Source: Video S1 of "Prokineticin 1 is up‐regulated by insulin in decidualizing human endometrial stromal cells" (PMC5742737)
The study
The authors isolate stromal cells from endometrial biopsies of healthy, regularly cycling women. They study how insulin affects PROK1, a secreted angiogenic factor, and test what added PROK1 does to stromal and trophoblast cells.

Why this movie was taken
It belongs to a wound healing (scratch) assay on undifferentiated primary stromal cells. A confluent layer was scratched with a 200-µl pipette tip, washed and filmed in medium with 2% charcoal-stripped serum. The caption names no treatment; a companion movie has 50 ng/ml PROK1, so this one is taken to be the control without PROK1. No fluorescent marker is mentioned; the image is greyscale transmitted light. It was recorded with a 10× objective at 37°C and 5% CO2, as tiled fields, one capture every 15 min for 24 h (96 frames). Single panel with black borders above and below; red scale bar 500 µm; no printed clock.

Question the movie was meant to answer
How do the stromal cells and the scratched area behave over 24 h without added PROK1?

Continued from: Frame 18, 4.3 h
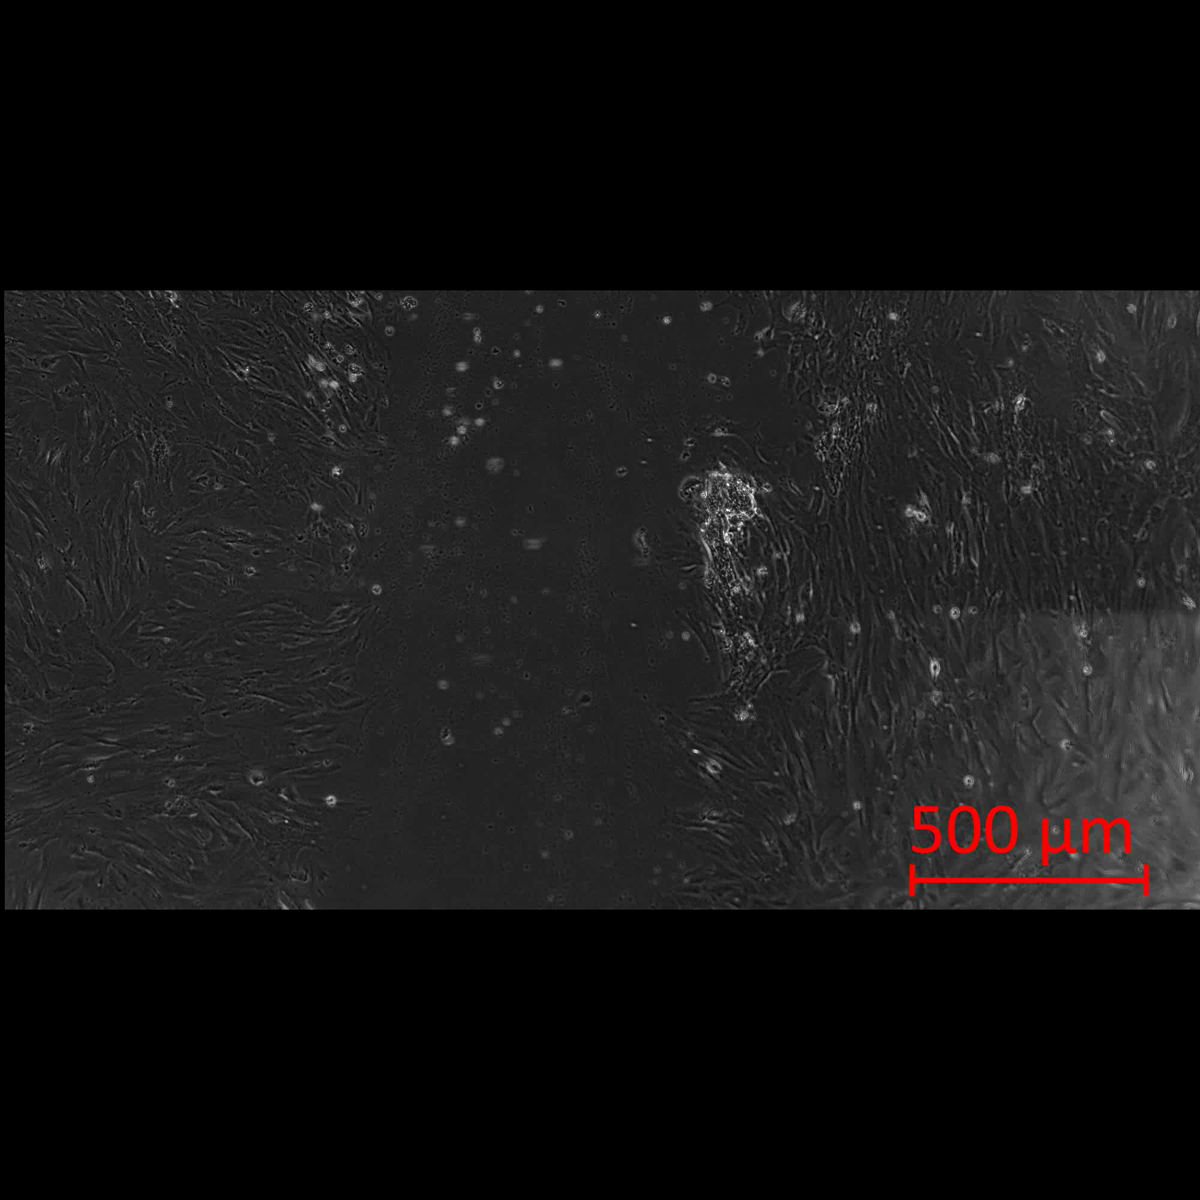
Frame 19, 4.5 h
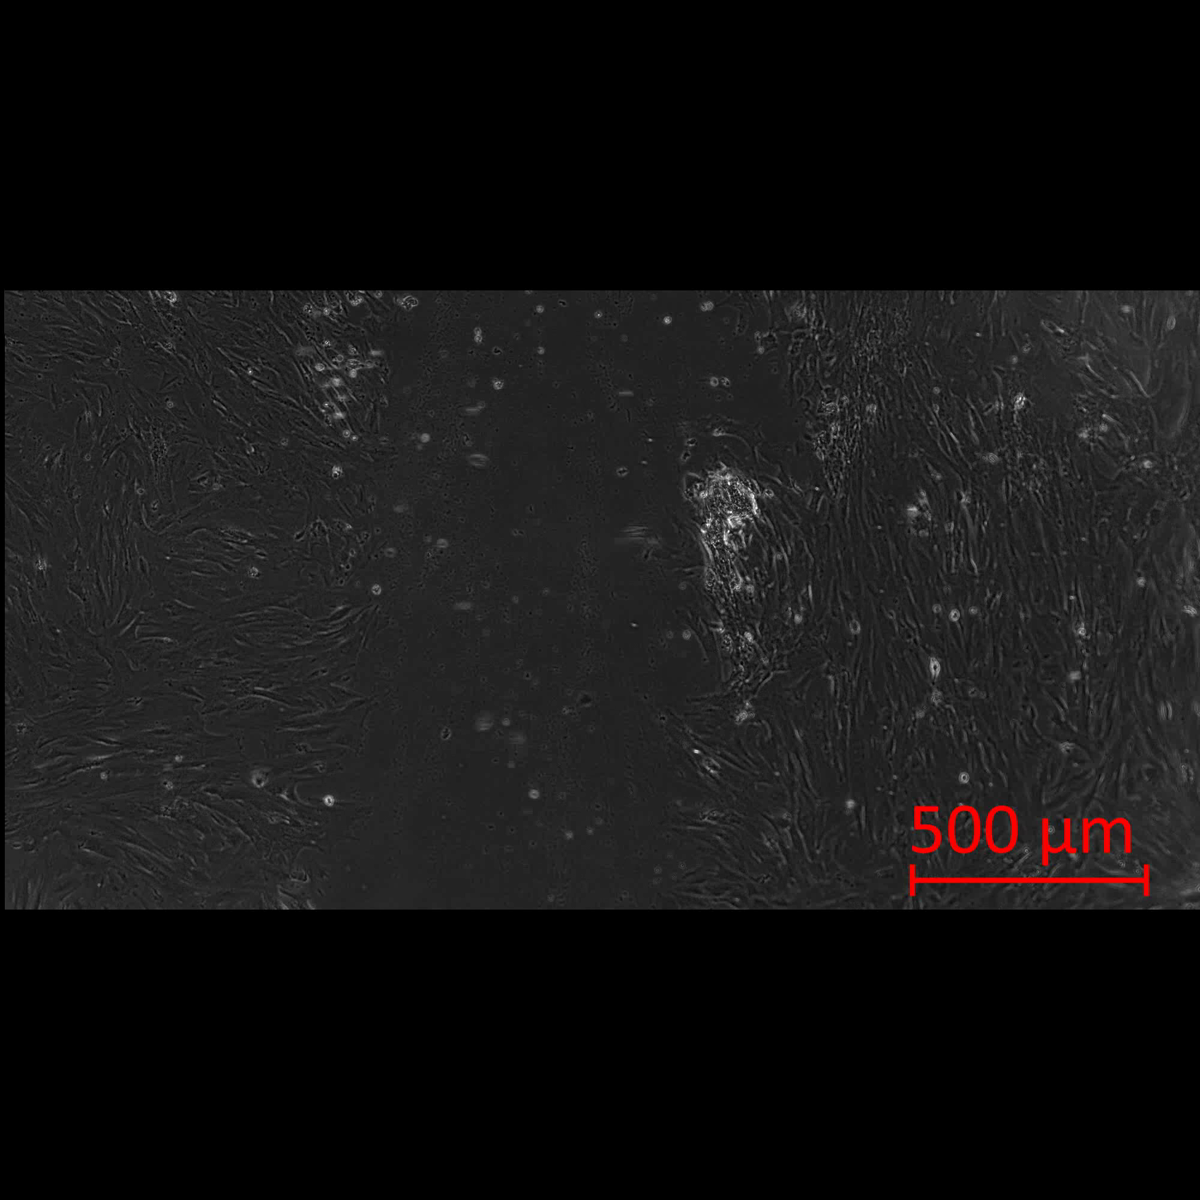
The folded flap continues to loosen into the stromal layer, with no broad advance of either margin. The remaining wound-facing border, still a dim line at 4.3 h, is now broken into granular cells, while the head stays thick and phase-bright. The release of the outer fold has thus continued downward, probably as cells lower and regain substrate contact. The lobe beside the head loses its smooth round rim and becomes irregular, so my lodged-clump reading is less secure: its cells may be starting to attach, or a loose clump may simply have shifted. Just beyond the head, a thin curved process is clearer, perhaps a cell extending along the flap's edge.

A body in the gap near the flap is now streaked, so it moved during capture and is loose or weakly tethered, not crawling. Deep in the intact sheet, the aligned cells and several rounded ones hold their places now that the illumination patch has gone, suggesting that motility there remains restrained by crowding.

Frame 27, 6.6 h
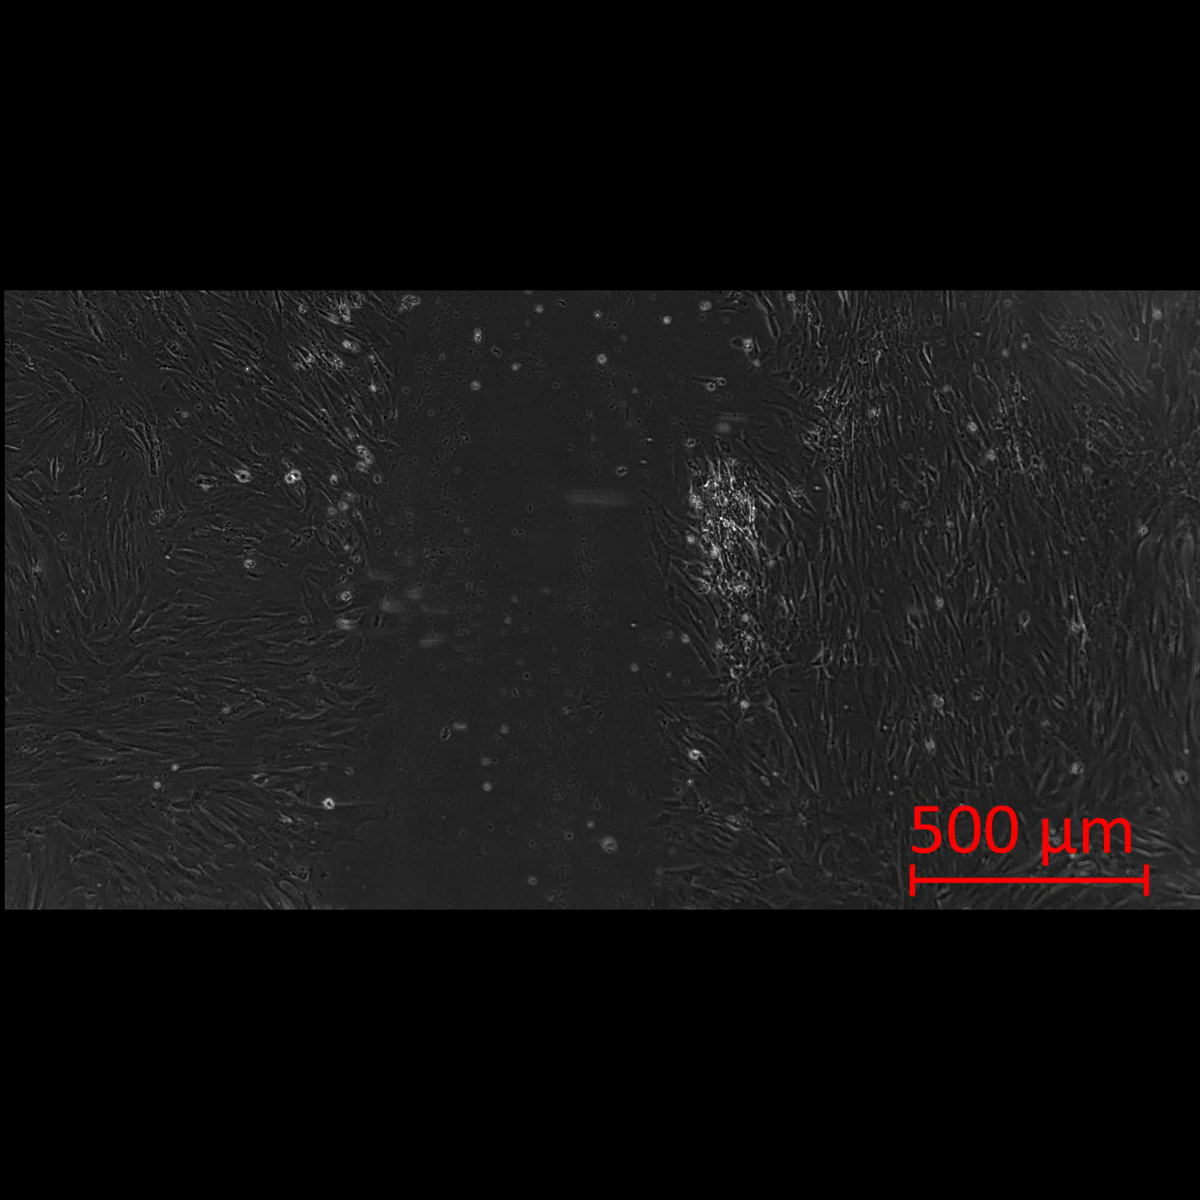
The stromal cells have left the lag behind and are now invading, most clearly around the flap. Its compact head has thinned into a lower, granular patch, and spindle cells emerge from its wound side and upper end, their tips roughly 50–70 µm farther into the gap than at 4.5 h. Such gradual, directed extension fits lamellipodial crawling by polarised cells, better than slumping. More elongated cells also fill the notch, still as separate individuals.

On the opposite margin, a ragged stretch of dark, granular material fills with slender cells by 6.3 h, while the cells above advance only slightly, perhaps 20–40 µm. Local edge repair still seems to precede broad closure; the central gap remains open.

Rounded bodies keep drifting. Several that had held their places on the flap-side sheet have gone, so my use of them as evidence of restrained motility was weak. In the opposite sheet, however, some round cells are dividing. One spindle swells, rounds at 6.1 h, is a tight pair at 6.3 h and lies low by 6.6 h; nearby, another cell rounded at 6.3 h is now a pair, and a third has just rounded. Cells well behind the edge therefore add to the population while edge cells crawl.

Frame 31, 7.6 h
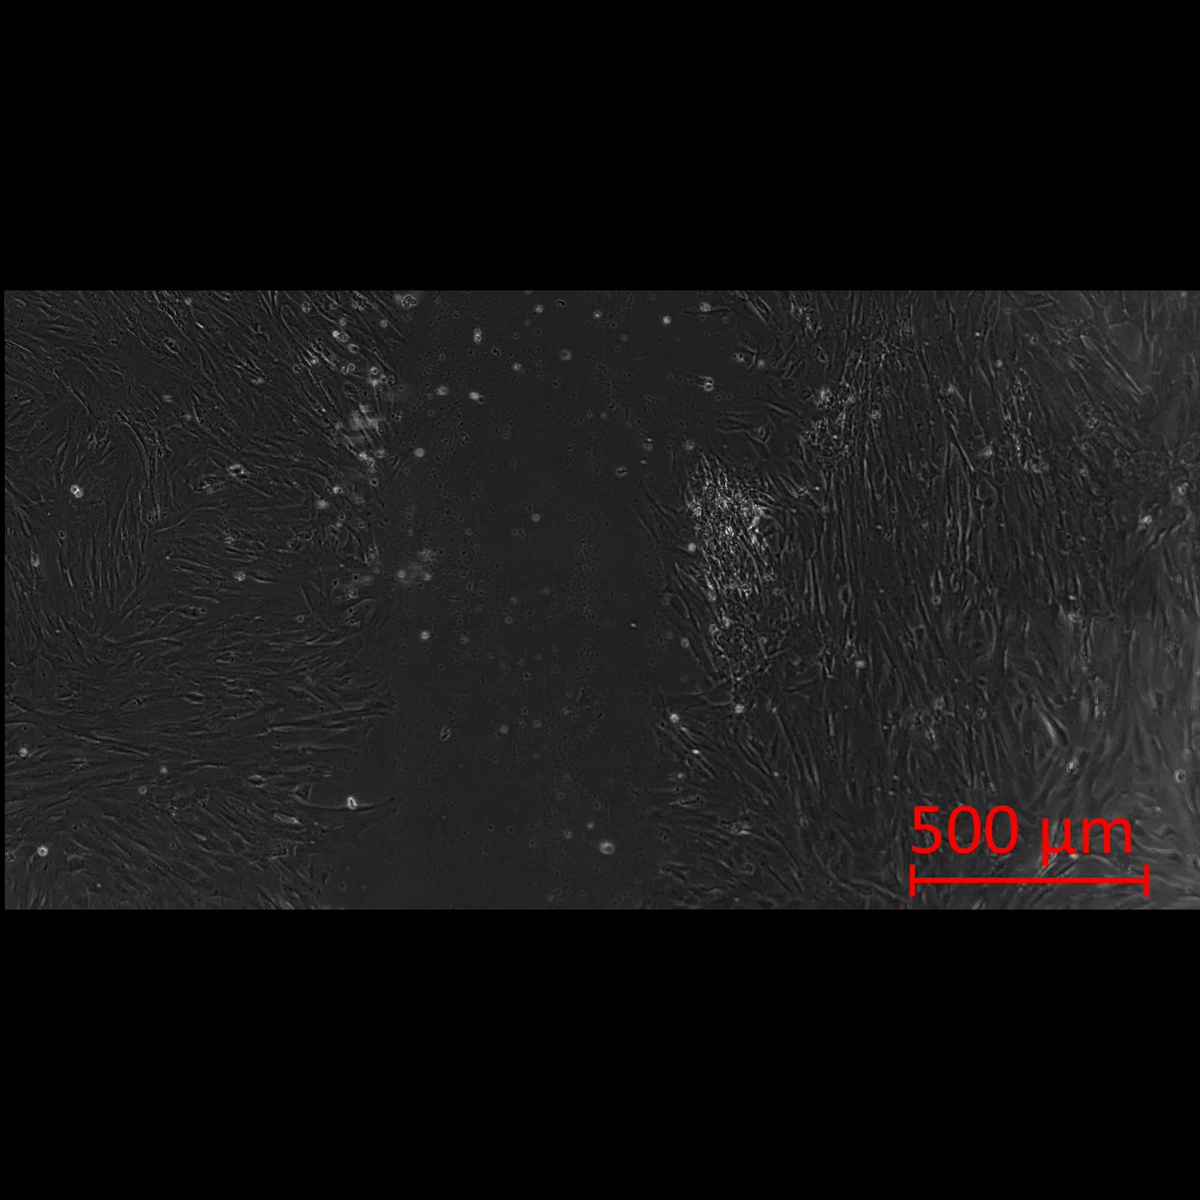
The stromal cells are moving individually into the damaged margin, while others divide deeper in the sheet. In the notch beside the flap, elongated cells extend into space that was emptier at 6.6 h, including one with a broad, flattened body, consistent with lamellipodial spreading. The flap head is still thick, but more slender cells show along its edges.

At the opposite margin, slender tips lower down reach about 20–30 µm farther into the gap. A bright rounded cell there, with a thin process pointing into the wound, shifts about 45 µm, mostly in one step near 7.1 h. It may be hauling its body forward after protruding, or it may be a loose body sliding along another cell. In the sheet behind it, the cell that had rounded at 6.6 h becomes two lobes at 7.1 h and is flattening where it lies by 7.6 h, so it has divided. The central gap stays open.

Deep behind the flap, aligned cells become curved from 7.1 h; by 7.3 h some are thicker and brighter, with small clear spaces between them. Local contraction or loss of cell contact is plausible, though changing tile illumination exaggerates the contrast.

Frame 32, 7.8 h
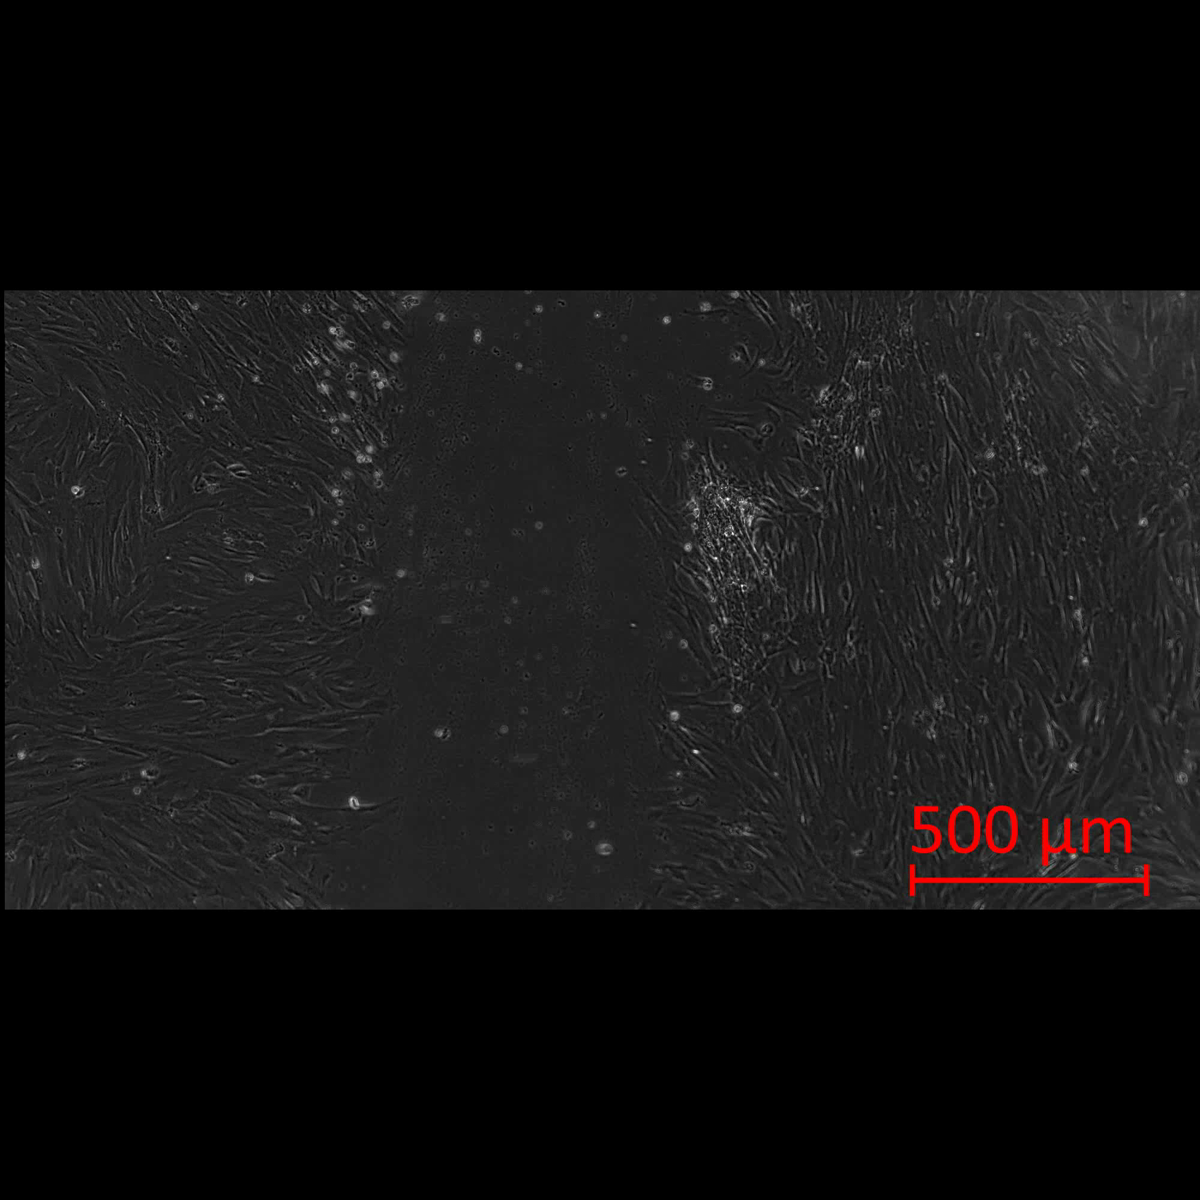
The stromal cells continue to spread individually from the damaged edge, with no measurable advance of either margin in these 15 minutes. In the notch, the broad, flattened cell stays nearly in place while slender processes beside it appear to reach slightly farther into the gap, consistent with protrusion preceding movement of the body. The flap head remains thick, but separate spindle outlines are clearer along its upper end and inner side, suggesting that its packed cells are still loosening and aligning.

In the opposite sheet, the new daughters seen at 7.6 h settle into low, slender outlines, and farther from the wound a two-lobed cell begins to dim in place, another division close to completion. Deep behind the flap, the curved cells and the small spaces between them persist after the illumination patch fades, so that arrangement was real. Much of their apparent thickening was not, which weakens my local-contraction reading.

On the opposite margin, the bright cell with the thin process barely shifts. Its earlier step has not continued, which fits stop-and-go crawling but also a loose body that has lodged.

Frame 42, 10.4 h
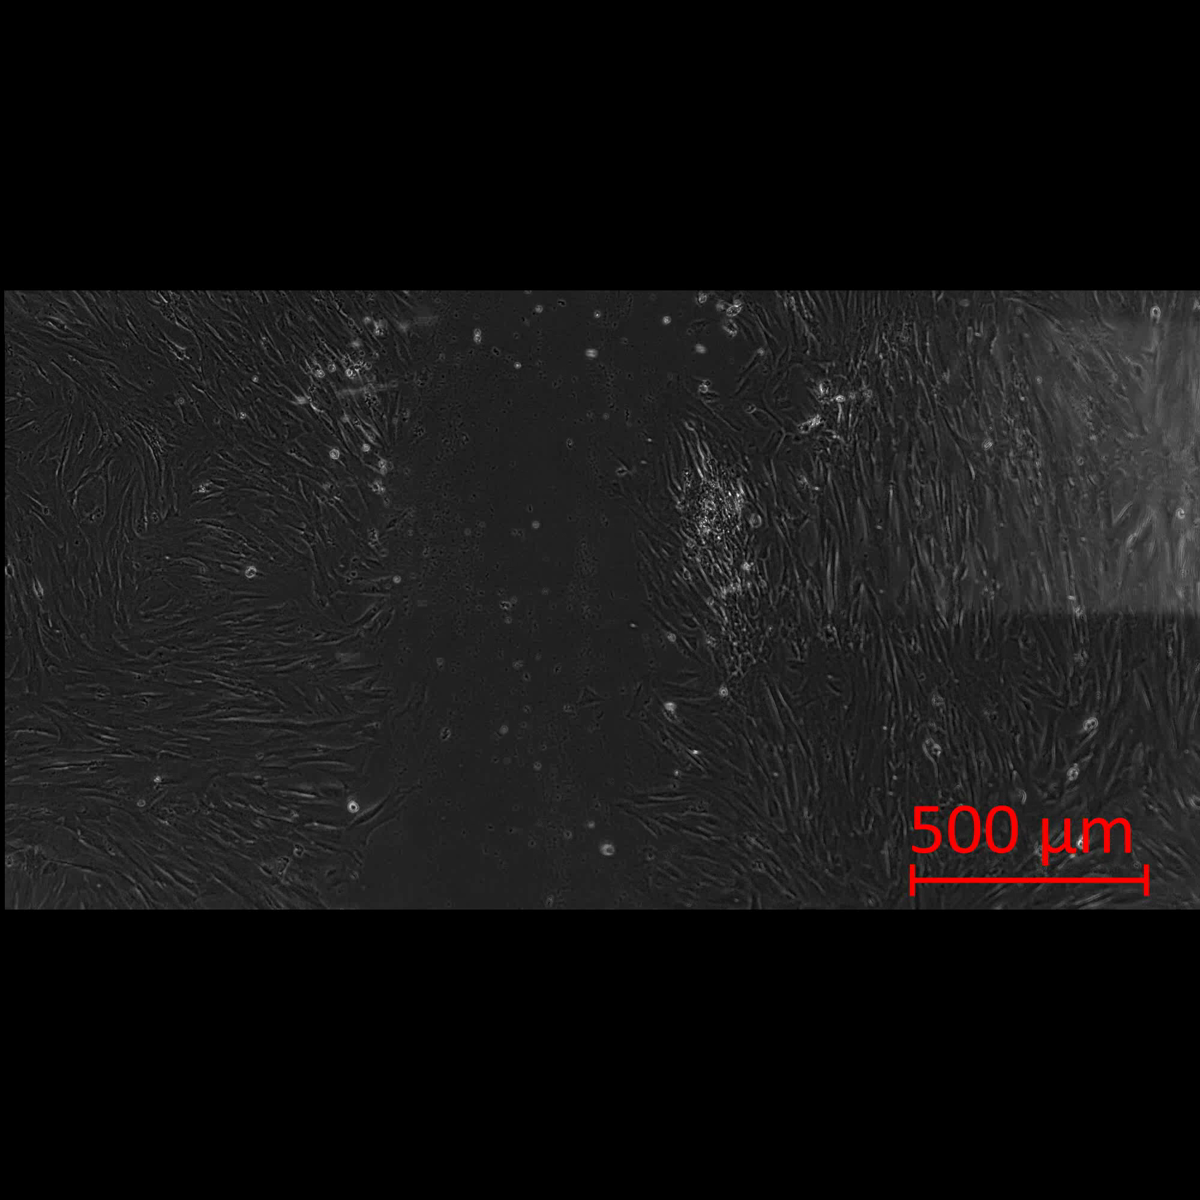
The stromal cells are turning the damaged flap into a loose, aligned stream, while the wound closes only slowly. The flap's granular head shrinks and dims, and a fan of long parallel spindles now extends from its upper end and wound side, most angled obliquely into the gap. Cells freed from the clump have probably rebuilt focal adhesions and polarised, with contact along neighbours' flanks keeping them parallel. Lower on that margin, separate slender cells reach perhaps 50 µm farther in. The opposite margin gains less, with only a few faint tips ahead of it, and the central gap remains open.

Division continues in both sheets. In the opposite one, two spindles round up, become paired at 8.8 h and 9.6 h and flatten within about 15 minutes; deep behind the flap a cell rounds by 9.3 h and is two-lobed at 10.1–10.4 h. Beside the notch, the neighbouring granular patch loosens, leaving a few bright, compact bodies, perhaps debris or dying cells.

The bright cell with the thin process has stayed nearly in place for over two hours, which weakens my stop-and-go crawling reading and favours a firmly held cell. Behind the flap, the curved cells give way to straighter spindles, but many lie obliquely, so the sheet is still rearranging rather than fully realigned.

